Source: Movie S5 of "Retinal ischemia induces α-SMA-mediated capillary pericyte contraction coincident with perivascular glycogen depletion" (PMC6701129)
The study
The authors block the central retinal artery of mice, then reopen it, and study how pericytes and blood flow in the retinal vessels respond during and after ischemia.

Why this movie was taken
It is one of a set made in living, anaesthetised NG2-DsRed mice with adaptive optics scanning light ophthalmoscopy, covering large arterioles, small arterioles and microvessels. This one is labelled small arterioles, recanalisation: for these experiments the artery was tied with a suture, which was then released. Single panel. Red: NG2-DsRed, labelled as smooth muscle cells; it is a sum of 1000 registered frames, so it is a fixed overlay and cannot show movement over time. Green: blood flow, pseudo-coloured from the motion contrast of moving red blood cells in near-infrared light; a vessel without moving cells gives no green signal. Capture was at 25 frames per second; the playback speed and the exact time after reopening are not stated for this movie. Scale bar 10 µm.

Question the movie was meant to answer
What is the state of blood flow in small arterioles, upstream of the microvessels, after the central retinal artery is reopened?

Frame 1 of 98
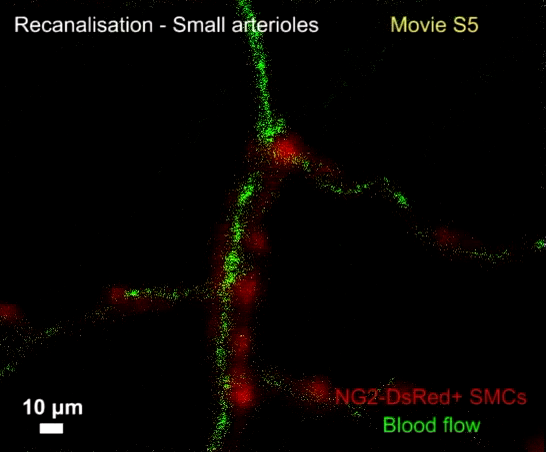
A small retinal arteriole is carrying red cells again after the central retinal artery was reopened: motion contrast runs along the trunk and into side branches on both sides. The retinal artery feeds arterioles, which feed microvessels. Mural cells wrapped around these vessels set their diameter by contracting or relaxing, and small changes matter because resistance rises steeply as the lumen narrows. Ischemia can upset this control. In other work, oxygen and energy loss raises calcium in mural cells and can leave them contracted after the artery reopens. The question here is whether blood gets through this upstream segment.

NG2-DsRed marks cell bodies spaced along the trunk, with fainter signal along its walls, and a bright soma sits at the upper fork. The vessel beyond that fork shows flow but little DsRed, so it may be a less covered branch, with blood probably arriving from the other end; one frame cannot give direction.

Perfusion looks uneven. The signal is dense in the trunk, sparse and broken in the branches, and nearly absent just below the fork. That gap could be a moment between red cells, a narrowed lumen, or a vessel leaving the focal plane. Persistence will help separate these.

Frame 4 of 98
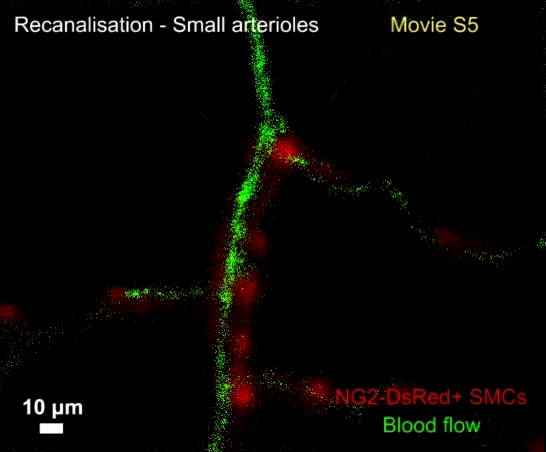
Red cells now run in a continuous column through the upper fork, so the segment that gave almost no signal is open. The trunk signal joins the vessel above the fork to the DsRed-lined stretch below, which argues against a fixed blockage or a vessel lying permanently out of focus there. This is the very next image, because the file repeats each one: 0.04 s later if successive captures are shown, 0.08 s if the file plays at true speed. Either is far too short for a contracted mural cell to relax; even fast-acting brain precapillary sphincters take a few seconds to widen (PMC12634987). The signal also rises by half in the vessel above the fork and doubles in the trunk just below, while the lower trunk barely changes, so denser or faster red cells, or better detection, reached the whole upper segment and not only the gap. The DsRed overlay is fixed and cannot test for wall movement.

The side branches stay sparse. In the right branch a dense patch near the bend has faded by half while signal beside the fork soma has strengthened, which fits unevenly spaced red cells or flicker at this low signal but does not give direction. Flow into these thinner branches is probably lower than in the trunk.

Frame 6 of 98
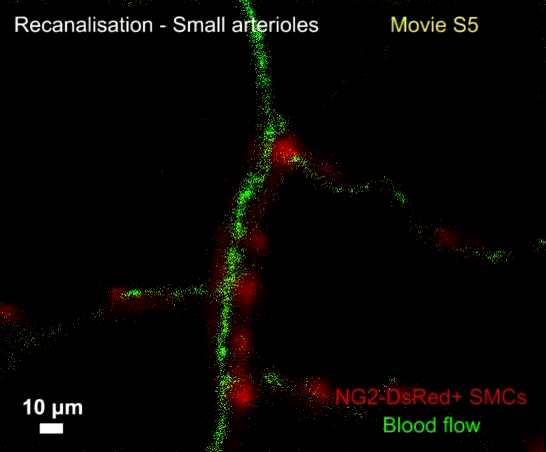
The arteriole stays perfused, and what varies is how strongly moving red cells register from one stretch to the next. Over one new image (0.04 to 0.08 s), the trunk's motion signal falls by about 45% above the fork, 40% beside the fork soma and 30% just below the gap, while the lower trunk beside the DsRed-positive cell bodies nearly doubles. Red cells travel unevenly spaced in plasma, so local density should fluctuate like this without any change in wall tone, although motion contrast also depends on speed and focus and part of this could be flicker.

The stretch just below the fork thins to a looser trace but stays bridged, well above its nearly empty state at the start, which supports the view that it is open. The fixed DsRed overlay cannot settle whether the lumen is mildly narrowed there.

The side branches still carry moving cells, and the faint third branch, off the lower trunk, doubles its signal. The right branch's bend stays faint. Persistent faint signal argues against complete blockage, but gives no flow rate or direction.

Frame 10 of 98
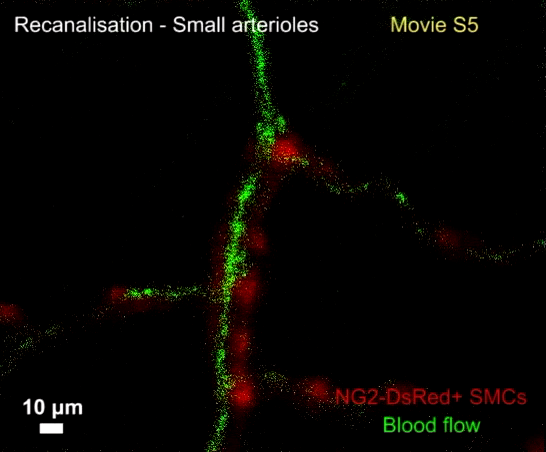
The trunk still carries red cells, but motion signal has nearly gone again from the short stretch just below the upper fork, while it stays dense on both sides. The loss is in the same place as in the first frame and is present in both new images of this interval (0.04 to 0.08 s apart). A plasma gap carried by the flow should move along the vessel, so I now favour a local cause over the single passing gap I proposed earlier.

One candidate is a narrowing under the fork's mural cells that lets red cells through unevenly. Another is a dip in the vessel that slips in and out of focus as the tissue moves, or a stretch where speed changes weaken the motion contrast. The fixed DsRed overlay cannot show contraction.

The side branches keep a low signal, with dense clumps beside the left branch's DsRed-positive cell and a patch back at the right branch's bend.

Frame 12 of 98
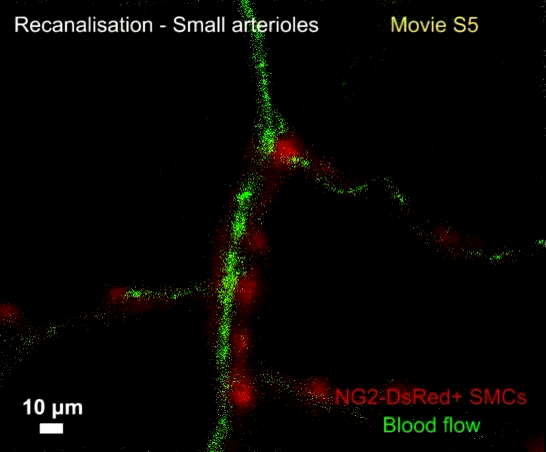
The arteriole keeps conducting red cells, and the weak stretch just below the upper fork persists: moving cells are dense down to the fork soma, nearly absent just beyond it, then dense again along the DsRed-lined trunk. One more image, 0.04 to 0.08 s later, strengthens the case for a local cause over a passing plasma gap, though narrowing, focus and weak motion contrast remain unseparated.

Elsewhere the pattern shifts freely. The bulge of signal beside the mid-trunk mural cells has thinned by nearly half, while the previously thin stretch below the left branch has nearly doubled. It is tempting to read this as a clump of red cells moving down the trunk, but mean speeds in mouse retinal vessels range from 0.5 to 23 mm/s (PMC6516827), or at least 20 µm per image and often far more, so individual clumps cannot be matched or direction inferred.

The right branch shows a more continuous trace from the fork soma to its bend, which argues against lasting obstruction.

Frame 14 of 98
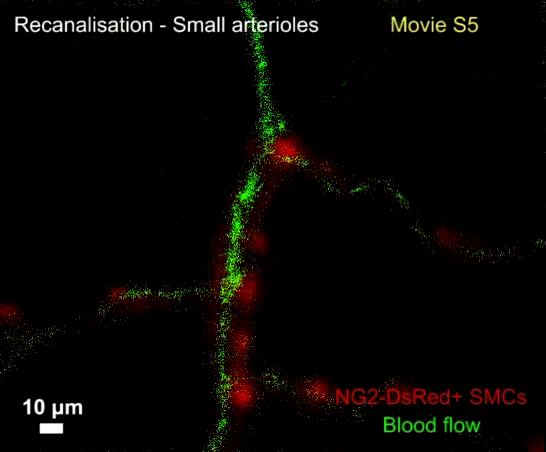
Red cells again bridge the stretch just below the upper fork, as a thin, sparse trace joining the vessel beside the fork soma to the dense trunk below. One image (0.04 to 0.08 s) is too short for mural cells to relax meaningfully, so this segment was probably open throughout, with its detected red-cell traffic rising and falling. Uneven cell spacing through a fixed narrowing could do this, as could a focus shift or changing motion contrast.

Meanwhile the trunk below the left branch, dense a moment ago, has thinned by half. Because thinning is not confined to the fork, my case for a local cause there is weaker, though the fork remains the place that empties most completely and repeatedly.

The left branch keeps a fine trace between the trunk and its DsRed-positive cell at almost unchanged strength, while the right branch remains patchy. Both still receive red cells, but neither their flow rate nor their direction can be read here.

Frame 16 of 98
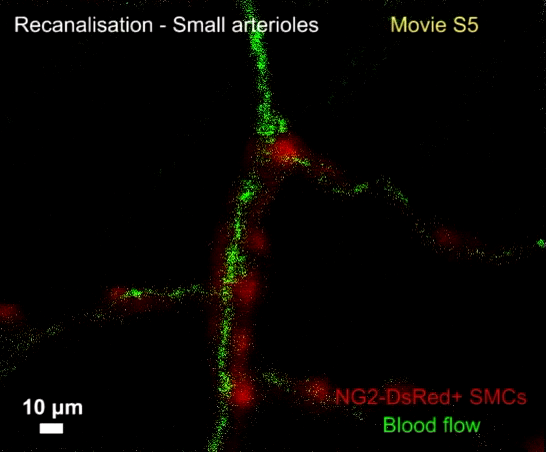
The stretch just below the upper fork has almost emptied of motion signal again, one image (0.04 to 0.08 s) after red cells bridged it, while moving cells are denser in the vessel above and present throughout the trunk below. If these segments carry one stream, the cells must cross the gap, so it is unlikely to be truly blocked. In a narrowed segment, red cells would speed up and thin to near single file, leaving fewer to detect. A focus dip or weak motion contrast would look the same.

The emptying is not confined to the gap: the upper trunk's red-cell column, down to the mid-trunk mural cells, loses about 40% of its signal in the same step, while the lower trunk fills by about a quarter. A looser stretch of red cells reaching well beyond the fork therefore explains this dip as well as a purely local cause does. Smooth muscle cannot plausibly constrict and relax this fast.

The left branch still receives cells, with a clump beside its DsRed-positive cell, and the right branch remains patchy.

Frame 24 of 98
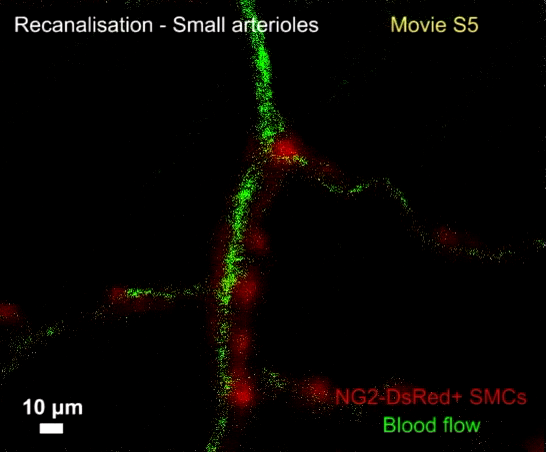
The arteriole stays perfused, with no lasting change in supply over four new images (0.16 to 0.32 s). In the last one, moving red cells double their signal above the fork, in a column that widens from about 4.0 to 4.6 µm, and strengthen by about a quarter in the trunk just below. Smooth muscle cannot relax within one image, so red cells are more likely filling more of the existing lumen or being detected better. A heartbeat surge should brighten the whole arteriole, but the mid-trunk does not change and the lower trunk, below the left branch, dims slightly, so a local packing or focus change fits better.

The stretch just below the fork remains weak throughout, with a sparse trace across it now. The dense spot beside the left branch's DsRed-positive cell also keeps its place, although red cells should be moving through it. That corrects my reading of it as a red-cell clump: vessel depth, local speed or lumen shape probably sets such fixed strong and weak sites, so the fork gap need not mean constriction. The right branch keeps a fine, nearly continuous trace, arguing against complete blockage there.

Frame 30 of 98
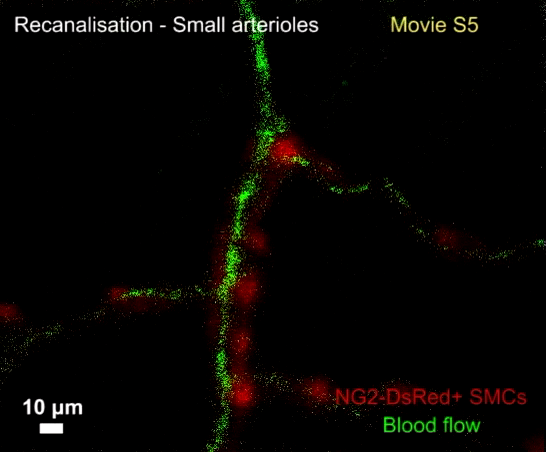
The arteriole stays open, and the main change over three new images (0.12 to 0.24 s) is where red cells register most strongly. The vessel just above the fork fades step by step to about half, and the fork mouth fades with it, while the lowest trunk beside its last DsRed-positive cell strengthens by about half. The stretch below the fork is best bridged in the middle image and weak at its core in the others, so it does not follow the vessel above. A steadily tight constriction fits less well than red-cell packing that varies from place to place, although focus and local speed could still contribute.

All visible branches keep their supply. The left branch holds its strong site beside the DsRed-positive cell, and the right branch shows broken but recurring signal around its bend. A third branch, off the lower trunk, gives faint, scattered signal throughout, so it probably carries few cells or lies partly out of focus.

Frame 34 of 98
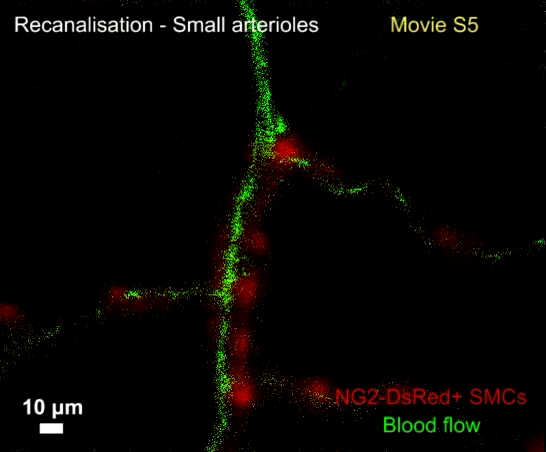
The arteriole stays open, and red-cell traffic through the upper fork dips and recovers over two new images (0.08 to 0.16 s). The stretch below the fork first loses most of its motion signal, leaving a gap of about 6 µm before the trunk. In the next image the fork mouth strengthens by about two thirds and joins the trunk through a thin trace. This is too fast for smooth muscle to relax. It is also local: the trunk just below the gap weakens as the fork mouth fills, so a pulse filling the whole vessel is a poor explanation, and uneven red-cell packing or a focus shift at the fork is more likely.

Something local probably makes this site prone to low signal, such as a modest narrowing, vessel depth or the way flow divides there, and the fixed DsRed overlay cannot choose among them.

A dense nub of moving cells also appears just above the fork soma, nearly doubling in one image. It may be the mouth of the right branch, passing over or under that cell, although the branch beyond stays fine and patchy, with no clear surge.

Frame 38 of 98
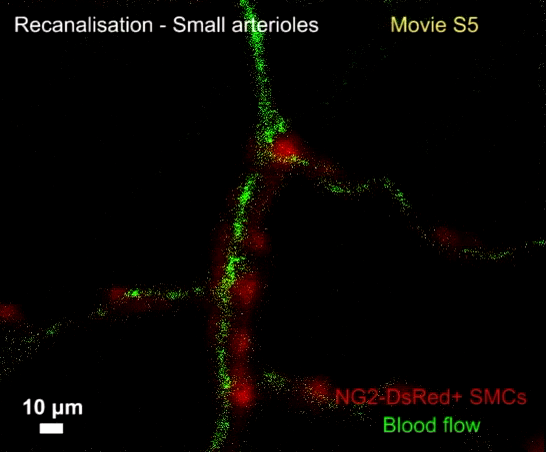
The arteriole stays perfused while its red-cell signal weakens in two steps over two new images (0.08 to 0.16 s). The fork mouth and the nub above the soma lose about 40% first, while the trunk just below briefly strengthens. Then the vessel above thins, the gap below the fork nearly empties at its core, and the upper and mid-trunk break into clumps. Thinning at several sites by the end fits looser red-cell packing better than constriction of one segment, though detection could also vary.

The branches do not thin in step. The third branch, off the lower trunk, doubles its signal, with a distinct patch near its origin, which strengthens the case that it is open. The left branch keeps its strong site but loses signal where it meets the trunk.

The right branch's trace runs along the lower edge of the fork soma toward the junction, so my reading of the nub above that soma as this branch's mouth now looks less likely. The nub persists, so it may be a separate vessel leaving the focal plane.

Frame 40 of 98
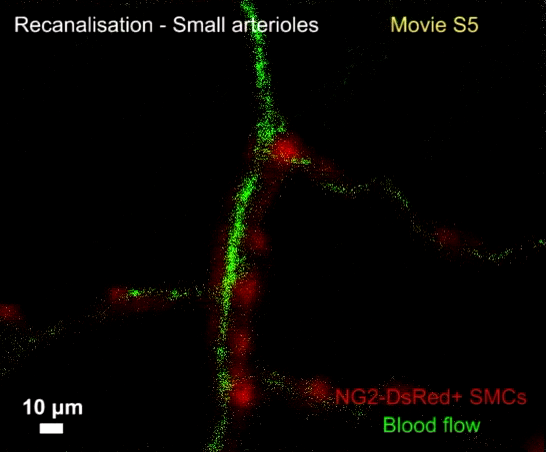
The arteriole's mid-trunk refills with red cells, so the thinning just before was temporary. Within one image (0.04 to 0.08 s), separate clumps become a dense, continuous column from below the fork to the left branch, doubling the signal beside the first mural cell. That fits closer red-cell packing or better detection, and is too fast for smooth muscle to relax.

The gap below the fork does not fill with the trunk. The dense column starts at almost the same place as before, with only a sparse trace crossing the gap. Because this boundary stays put while density beyond it rises, a fixed local feature, such as vessel depth, flow geometry or a modest narrowing, looks more likely than passing plasma alone.

The branches do not share the refill: the right branch fades beside the fork soma and around its bend, and the third branch's patch weakens. Their red-cell supply may vary independently of the trunk, although signal this sparse also flickers. The left branch keeps its strong site, slightly weaker.

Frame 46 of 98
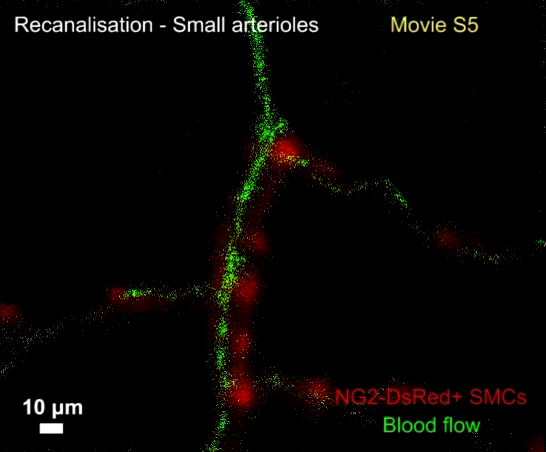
Red cells now fill the stretch below the upper fork as a continuous column, as they did briefly near the start, confirming that this segment of the arteriole can carry dense traffic. Over three new images (0.12 to 0.24 s) the gap's signal rises slightly, then jumps in the last one, too fast for mural cells to relax. The filled column, about 6 µm wide, is at least as wide as the trunk just below, so a severe fixed narrowing or a vessel lying permanently out of focus is less likely. A rigid boundary, as my previous note implied, is therefore too simple: the site is usually weak, but its edge is not permanent. Uneven red-cell packing, perhaps with a mild local narrowing or brief focus shifts, remains plausible.

As the gap fills, the trunk beside the next mural cell loses half its signal, and the stretch at the left branch's origin refills after a brief dip. Sparse sites therefore shift along an open vessel. The side branches keep their sparse supply, with no sustained change.

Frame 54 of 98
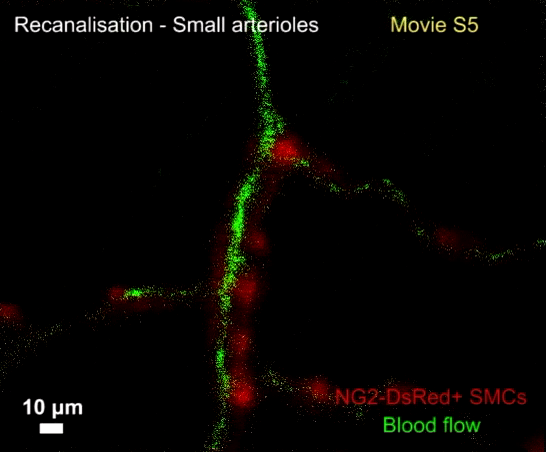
The arteriole stays perfused, and red cells leave the stretch below the upper fork as quickly as they filled it. The gap is nearly empty in the very next image, 0.04 to 0.08 s later, and it then carries only a sparse trace through the three that follow, while dense traffic resumes at nearly the same point down the trunk. The full column was therefore brief. My last note made too little of this edge, which is not permanent but keeps returning to one place, so some local feature probably shapes it. A modest narrowing or a depth change near the limit of focus would both fit.

The trunk beside the next mural cell does the opposite, more than tripling its signal to become the densest column in the vessel. Its earlier sparse phase was therefore not a lasting constriction there. The trunk below the left branch fills, then thins within one image, too fast for smooth muscle and consistent with uneven red-cell packing or detection flicker.

The side branches keep their sparse, broken supply, with no sustained recovery or loss.

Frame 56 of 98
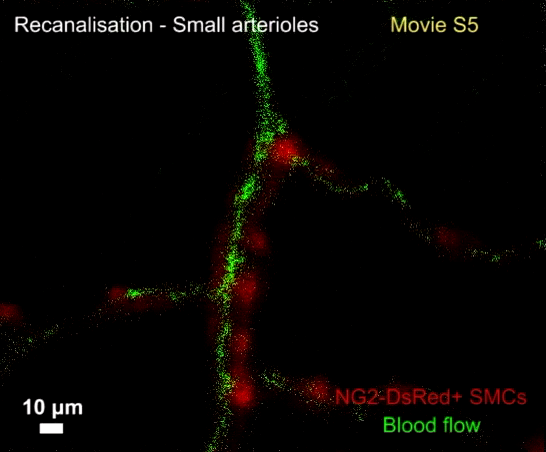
The arteriole stays perfused, with its red-cell signal redistributed rather than its supply changed. Over one image (0.04 to 0.08 s), the densest column, beside the first mural cell below the fork, fades to less than half its signal. Its width does not shrink (about 4.1 to 4.5 µm), so this is sparser or less detectable traffic and not a narrowing lumen. Moving cells stay dense just above and below it. This stretch has now been sparse, full and sparse again, too fast for smooth muscle, so uneven red-cell packing or detection flicker remains the likelier cause.

The gap below the fork gains some signal on its fork side but stays weak at its core, and dense traffic resumes at nearly the same place even as the column beyond it fades. That again favours a local feature there, without showing constriction.

The left branch gains a small clump between its strong site and the trunk, and a faint trace now reaches its origin. The right branch is slightly more continuous near the fork soma. Changes this small fit uneven spacing of red cells in open branches and do not show a sustained rise in supply.

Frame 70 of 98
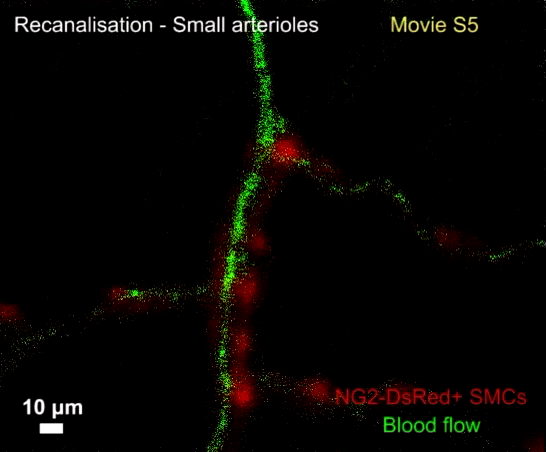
The arteriole stays perfused through seven new images (0.28 to 0.56 s), with no sustained rise or loss of supply. This spans about one to three heartbeats at the 186 to 302 beats per minute measured in anaesthetised mice (PMC6516827), but no regular beat shows in the signal. Red cells refill the upper trunk into a long dense column, which weakens and breaks up before filling again by the last image. Refilling this fast again points to shifting red-cell packing or detection, not changing smooth muscle tone.

The stretch below the fork is never densely filled, though its trace ranges from nearly absent to loosely bridged, while traffic on both sides varies. Such persistence is hard to explain by heartbeat phase alone and favours a local feature, still either a modest narrowing or a depth change.

A small spur of moving cells also recurs between two mural cells on the mid-trunk, so the bulge I earlier treated as shifting signal is probably structural, perhaps a side vessel leaving focus or a local widening. The side branches remain open but sparsely supplied.

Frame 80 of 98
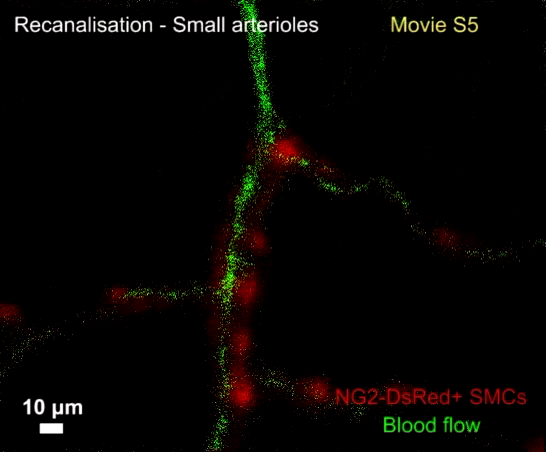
The arteriole stays perfused over five new images (0.2 to 0.4 s), and its red-cell signal keeps rearranging. Below the upper fork a looser trace bridges the gap, the gap nearly empties, and it is bridged again; the emptying takes one image, far too fast for smooth muscle. Five images cannot establish a rhythm, so this is better read as irregular variation in packing or detection than as flow pulses.

In the last two images the trunk just beyond is dense when the gap empties and loose when it is bridged. Earlier in this interval the two do not trade places so clearly, so this need not mean that cells are held back at the fork. The lower trunk, around the third branch's origin, meanwhile fades to about half, while the vessel above the fork ends denser than it began, so the fading is not a fall in supply to the whole segment.

The left branch's strong site fades, returns, then weakens toward a more even trace, so it is less fixed than I claimed. The right branch keeps its fine trace and the third branch its faint patch, supporting open but sparse supply.

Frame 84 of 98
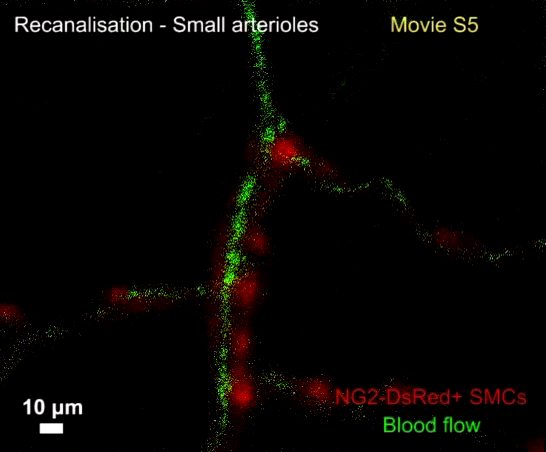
The arteriole stays perfused, and red-cell signal shifts from one side of the upper fork to the other over two new images (0.08 to 0.16 s). The vessel above the fork fades stepwise to less than half, while the trunk beside the first mural cell below doubles, giving a dense column as far as the left branch. The lowest trunk also doubles, recovering from its recent fading. The short stretch where the dense column starts hardly changes. These opposite changes argue against a field-wide loss of detection or one pulse filling every segment together. Uneven red-cell packing could produce them, as could a slight focal tilt, and neither gives direction.

The gap below the fork stays bridged at first, even as the trunk beyond grows denser, then nearly empties. The column's edge returns to its usual place, keeping a modest narrowing or depth change plausible.

The nub above the fork soma reappears as a distinct spot, supporting a separate vessel leaving focus. The side branches keep their sparse supply.

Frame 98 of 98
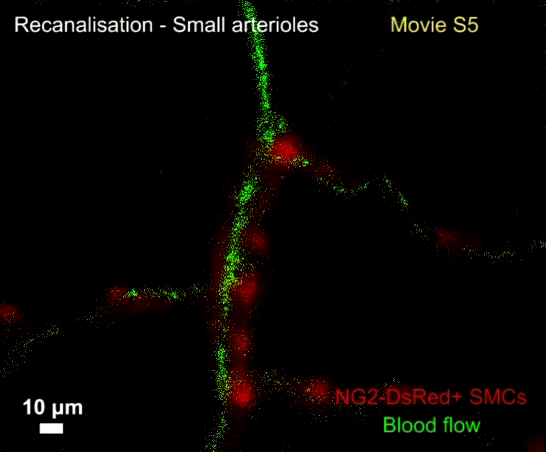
The arteriole ends the movie still perfused, after seven more images (0.28 to 0.56 s). Red cells refill the vessel above the fork in the first of these while the trunk below stays dense, so the opposite shift I described across the fork was momentary. The upper vessel then thins and refills, consistent with changing red-cell packing or detection.

The stretch below the fork stays sparse but bridged for most of this interval, and dense traffic resumes at nearly the same place. A modest narrowing or depth change there remains plausible, but neither blocks the trunk. The side branches keep a sparse but continuing supply.

Over the whole recording, 49 different images spanning about 2 to 4 s, reopening the artery has left this upstream segment conducting red cells. Its motion signal does drift down, by about 16% in the trunk from the first third to the last. Faint scattered signal away from the vessels falls by at least as much, so weakening detection probably explains most of it, though a small fall in flow cannot be excluded. No heartbeat rhythm stands out. Perfusion here does not show normal flow, because there is no baseline or velocity, and it does not show that the microvessels downstream refill. Any slower contraction or relaxation of the mural cells would need longer recording and visible vessel walls.

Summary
The reopened retinal artery feeds this small arteriole, whose mural cells set its diameter and so help set flow to the microvessels. Red cells moved through its trunk in every image. The file repeats each image, so its 98 frames hold only 49 different ones, spanning about 2 s if successive captures are shown or 4 s if the file plays at true speed. The motion signal changed from one image to the next, within 0.04 to 0.08 s, too fast for mural cells to contract or relax. It showed no heartbeat rhythm, so uneven red-cell packing or detection changes are likelier causes. Most of the pattern was fixed in place: some stretches were persistently strong and others weak. The stretch below the upper fork was the weakest near the fork, at about 40% of the trunk's typical signal: nearly empty at the start, densely filled at frames 4 and 46, and sparse but mostly bridged otherwise. The side branches carried a faint signal that never disappeared. Trunk signal drifted down by about 16%, with a similar or larger fall in the faint signal away from the vessels, so detection probably weakened. The DsRed overlay is fixed, so mural-cell movement could not be followed.

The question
The movie answers this partly. After the artery was reopened, this small arteriole conducted red cells: frames 1, 14, 34, 56 and 98 all show traffic in the trunk and some in the side branches. Frames 4 and 46 show the weak stretch below the fork carrying a full column, so it was not permanently blocked. An arteriole filmed before ischemia in the same study also has persistently weak stretches, at about a quarter to a third of the signal beside them, so such a site is not by itself a sign of ischemic constriction. Work in brain, heart and retina places post-ischemic constriction at capillary pericytes even when upstream arterioles flow again (PMC8947765), and this perfused arteriole is compatible with that. Whether its flow was normal is unknown, because this vessel has no pre-occlusion recording, velocity or lumen measurement. One vessel over a few seconds, at an unstated time after reopening, cannot represent all small arterioles or show whether microvessels refilled.

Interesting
First, the weak site lies beside a bright DsRed-positive soma at a branch point. In mouse cortex, bright NG2-DsRed cells encircle precapillary sphincters where capillaries leave an arteriole (PMC6971292), but there the narrowing is in the branch, whereas this weak site is in the trunk, and a depth change is equally possible. Confidence is high that it recurs and low about its cause. Focus stacks with lumen and velocity measurements before and after ischemia, then a vasodilator, would test this.

Second, the red-cell column is only about 5 µm wide inside a DsRed outline of about 20 µm, and it runs off-centre, away from the wall bearing most of the somata. This could reflect a thick wall with bulging somata, a cell-poor plasma layer or misregistration with the summed overlay. Confidence is moderate in the offset and low in its meaning. Labelled plasma with simultaneous wall imaging would separate these.

Third, signal in the right branch beyond the fork soma barely followed the trunk, while the left branch's strong site followed it weakly. Uneven red-cell partitioning at branch points could do this, but sparse signal also flickers. Confidence is low; counting cells and measuring velocity in parent and branch, with heartbeat recorded, would test it.

